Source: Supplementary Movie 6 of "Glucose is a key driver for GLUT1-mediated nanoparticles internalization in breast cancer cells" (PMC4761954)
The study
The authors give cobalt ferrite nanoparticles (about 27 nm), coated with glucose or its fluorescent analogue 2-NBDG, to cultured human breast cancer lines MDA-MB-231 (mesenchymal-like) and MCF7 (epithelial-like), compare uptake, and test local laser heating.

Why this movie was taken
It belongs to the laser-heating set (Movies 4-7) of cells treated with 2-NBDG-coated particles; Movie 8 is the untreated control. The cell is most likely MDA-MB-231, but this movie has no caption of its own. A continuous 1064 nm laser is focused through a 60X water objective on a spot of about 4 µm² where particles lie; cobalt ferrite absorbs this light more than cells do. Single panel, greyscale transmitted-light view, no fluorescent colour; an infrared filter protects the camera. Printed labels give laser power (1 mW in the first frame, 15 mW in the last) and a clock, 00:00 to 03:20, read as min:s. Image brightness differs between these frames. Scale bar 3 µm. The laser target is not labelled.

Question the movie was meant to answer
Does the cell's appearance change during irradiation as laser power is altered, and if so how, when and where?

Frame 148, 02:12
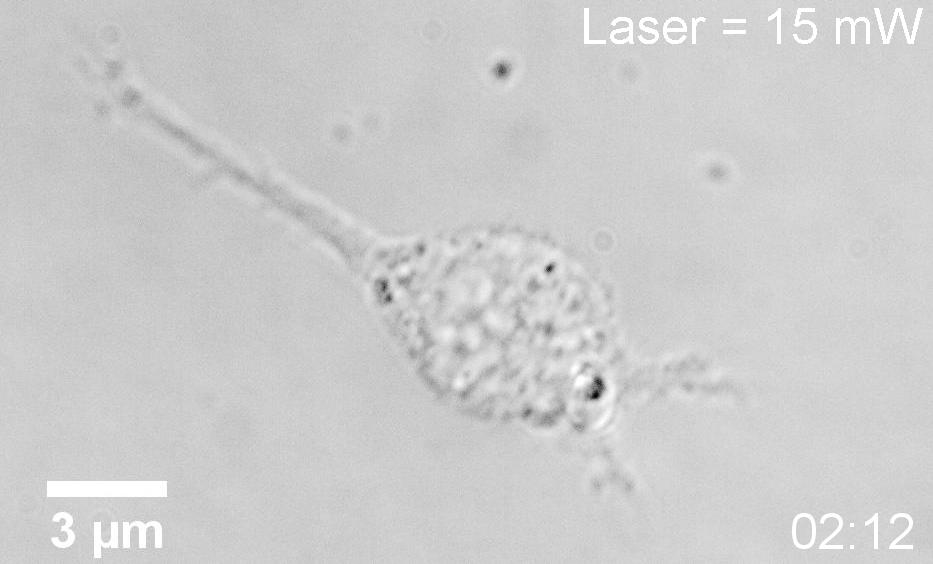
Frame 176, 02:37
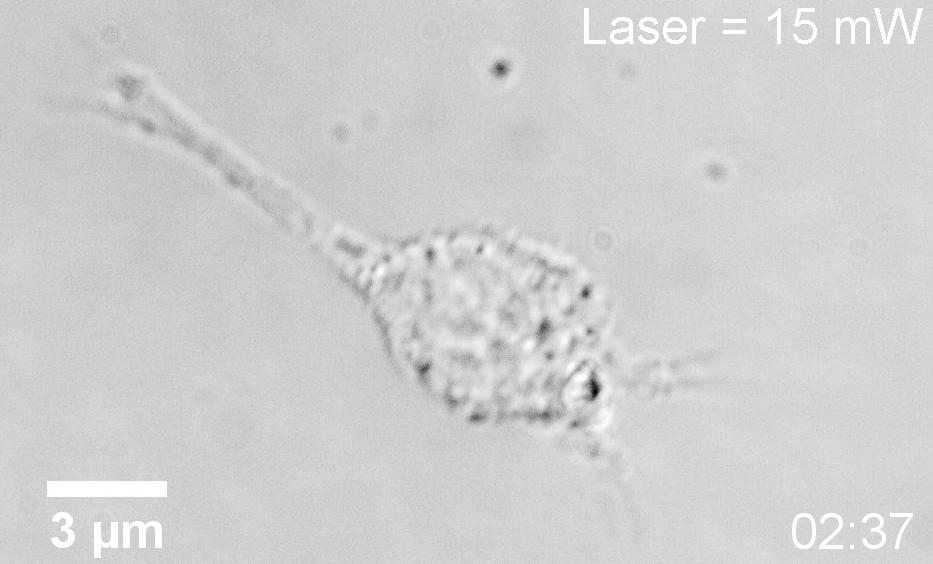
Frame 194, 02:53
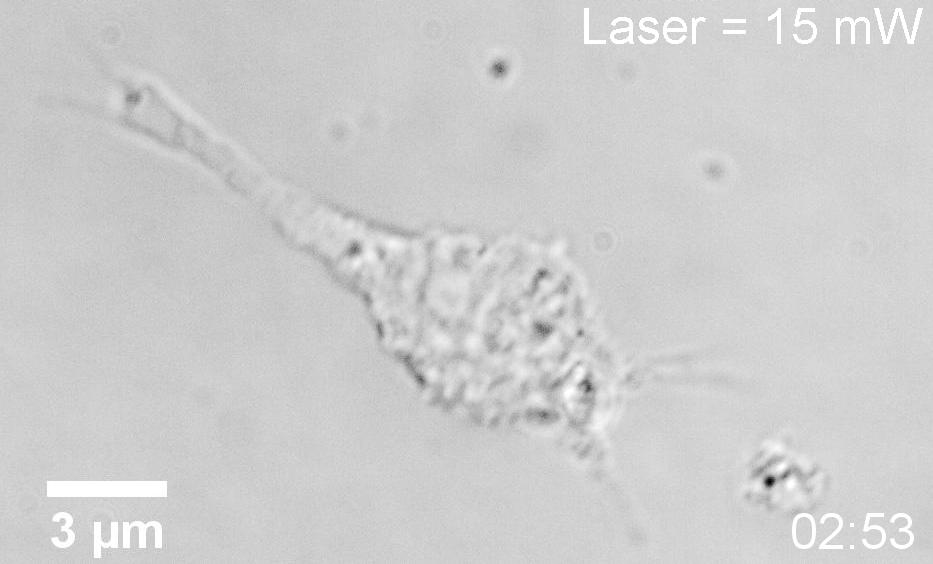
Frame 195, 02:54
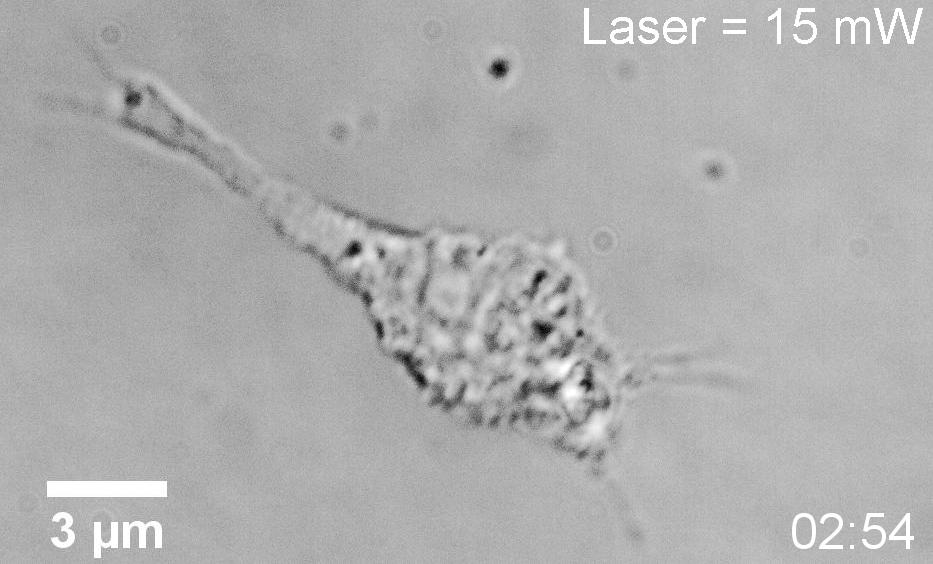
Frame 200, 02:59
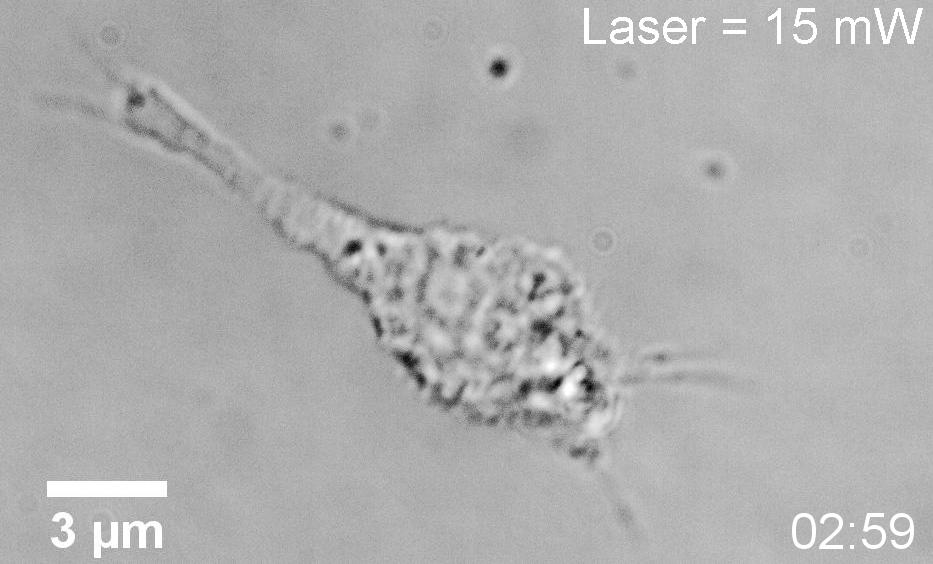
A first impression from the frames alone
Sudden whole-cell transition after more than 90 s at constant 15 mW, reaching a process more than 10 µm from the target. Frames: for most of the time at 15 mW the body and long process hold. Then, within a few seconds around 02:22-02:26, granules shift faster, the short extensions become thin straight fibres, and the far tip compacts with straight fibres beyond it. Outside specks stay nearly constant. Established: in water, heating near a focus settles almost at once, so direct heating alone does not explain such a delay. Inference: a threshold may have been crossed, such as a calcium rise, RhoA/ROCK contraction, loss of an adhesion, or leakage from a damaged vesicle, and the cell then responded as one mechanical unit. The cause is unproven, and spontaneous retraction or a small focus change remain possible.

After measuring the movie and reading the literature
Heated cell's sudden retraction may be film editing
In one cell heated through swallowed particles, movement did speed up everywhere at once late in the movie, but the cell was already slowly retracting, a repeated frame sits inside the jump and a background speck shifts with it, so a cut or change of pace in the film may explain part of the suddenness.

The decisive test, real time between frames, cannot be run: there are no raw timestamps and the printed clock simply follows frame number. What follows rests on one cell and one event.

The movie shows a particle-loaded cell under a focused infrared laser. The first reader saw the whole cell change abruptly near 02:22 after a quiet spell at constant 15 mW, and suggested a threshold followed by a response as one unit.

The change is real. Frame-to-frame change jumps at frames 158, 160 and 162-164 in 7 of 7 cell regions, from target to far tip, tens of robust deviations above preceding frames. Most tracked blocks speed up 4-12 fold, the tip 2.3 fold. The extensions draw in and the tip later compacts with straight fibres beyond it. No delay with distance is resolved.

Two corrections are needed. The cell was not holding still: extensions and process crept inward from about frame 118. And the outside is not wholly constant: a sharp speck moves about 1 pixel over frames 156-160, then drifts faster, without a contrast change.

A bend shared by every trajectory is also what a change of playback pace gives. Six exact duplicate frames occur; one coincides with the 15 mW label, one ends the file, one (159) lies inside the event. They look like joins. But only 2 of 5 interior duplicates are followed by a clear jump, and the rise begins just before frame 159.

Sister movies give mixed support. In Movie 5 the whole cell steps at frame 162 and then changes about ten times faster per frame; brightness also drops in 6 of 6 cell-free boxes, beyond all control positions in 4. That favours a cut there, although a lamp or focus change is possible and Movie 5 has no duplicate frames. Movie 4 speeds up more gradually, with no usable background step. Movie 7 is dominated by refocusing. The one untreated cell, Movie 8, shows no step in 38 clear frame pairs.

I infer a real retraction, possibly provoked by heating, whose suddenness is partly due to editing (about 50%). A genuine delayed threshold remains possible (about 28%), because the burst exceeds the later rate. Heat as cause, calcium, contractility, adhesion and leakage are all untested.

The paper already reports contraction and cytoplasm rearrangement depending on irradiation time, but not this timing; its supplementary PDF was unavailable. The nearest other paper shows calcium spreading from heated endocytosed capsules.

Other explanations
(1) True delayed threshold with the cell responding as one unit (calcium, contractility, adhesion loss, vesicle leak): about 28%. For: bursts rather than uniform scaling; onset before the duplicate; 2 of 2 interpretable other treated movies change late, the 1 untreated does not. Against: the outside speck moves too; the cell was already retracting; Movie 5's step carries a background step. No reporter, inhibitor or matched untreated group, so mechanism is untested; a fast calcium wave and a mechanical pull look the same at this frame rate.
(2) Stage touch or small refocus at 156-160 as main cause: about 10%. For: 1 px speck shift. Against: speck contrast unchanged; the cell deforms non-rigidly and retraction continues.
(3) Spontaneous or handling-related retraction unrelated to heat: about 12%. For: one treated cell here, one untreated cell in total. Against: Movie 8 static in clear frames.
(4) Pure noise or display scaling: excluded; noise-normalised rises of tens of robust deviations inside the cell only.

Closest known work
Nearest is PMC4761954 itself (opened): same movie set; reports contraction under particle heating depending on irradiation time. Left over as new: only the sudden, simultaneous onset in this one cell, which may be partly editing.
PMC11469046 (opened, keyword passages): near-infrared heating of endocytosed gold-bearing capsules raises calcium from the irradiated spot and spreads through the MCF-7 or HeLa cell, with neighbours responding within a few to tens of seconds. Same: heaters inside endosomes, remote response. Differs: 0.039 s pulses, calcium readout, no contraction in the passages read.
PMC6315732 (opened, keyword passages): light-triggered melanoma apoptosis with polydopamine particles over hours; different time scale.
Abstracts only: PMC4645119 (1455 nm microheating causes fast neurite outgrowth, opposite sign); PMC3332049 (bulk 45 °C heating alters melanoma shape and F-actin); PMC9393153 (threshold calcium transients to laser heat in neurons).
No paper found with delayed sudden whole-cell retraction under constant focal particle heating, in six searches.

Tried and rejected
Noise correlation between frames as a clock: near zero throughout, uninformative. Fainter specks: too noisy (+/-0.6 px) or contaminated by the widening process, so stage motion could not be confirmed from a second speck. A camera-fixed ring: box contaminated by cell edge. Background texture: flat through the step in Movie 6, gives no support to a cut. Floating debris: the detector mostly flagged refocusing and one fixed speck, with a few real passers at about frames 172-173, 194, 201-203, 212; too few to calibrate time. Jitter of an edge particle in Movie 5: unchanged across the step but saturated at lag 1, so uninformative. Movie 4 background step at 171: within its own flicker, no support for a cut. Movie 4: tip motion rises gradually from about frame 153 before the stronger rise at 171, and the cell's nuclear region hardly changes, so it is not a clean whole-cell step. Movie 7: body, target and neighbouring cell change together with refocusing, not testable. Frame 204 is a field shift of about 24 px, not cell motion. One Movie 5 registration failed on a software argument and was not repeated.

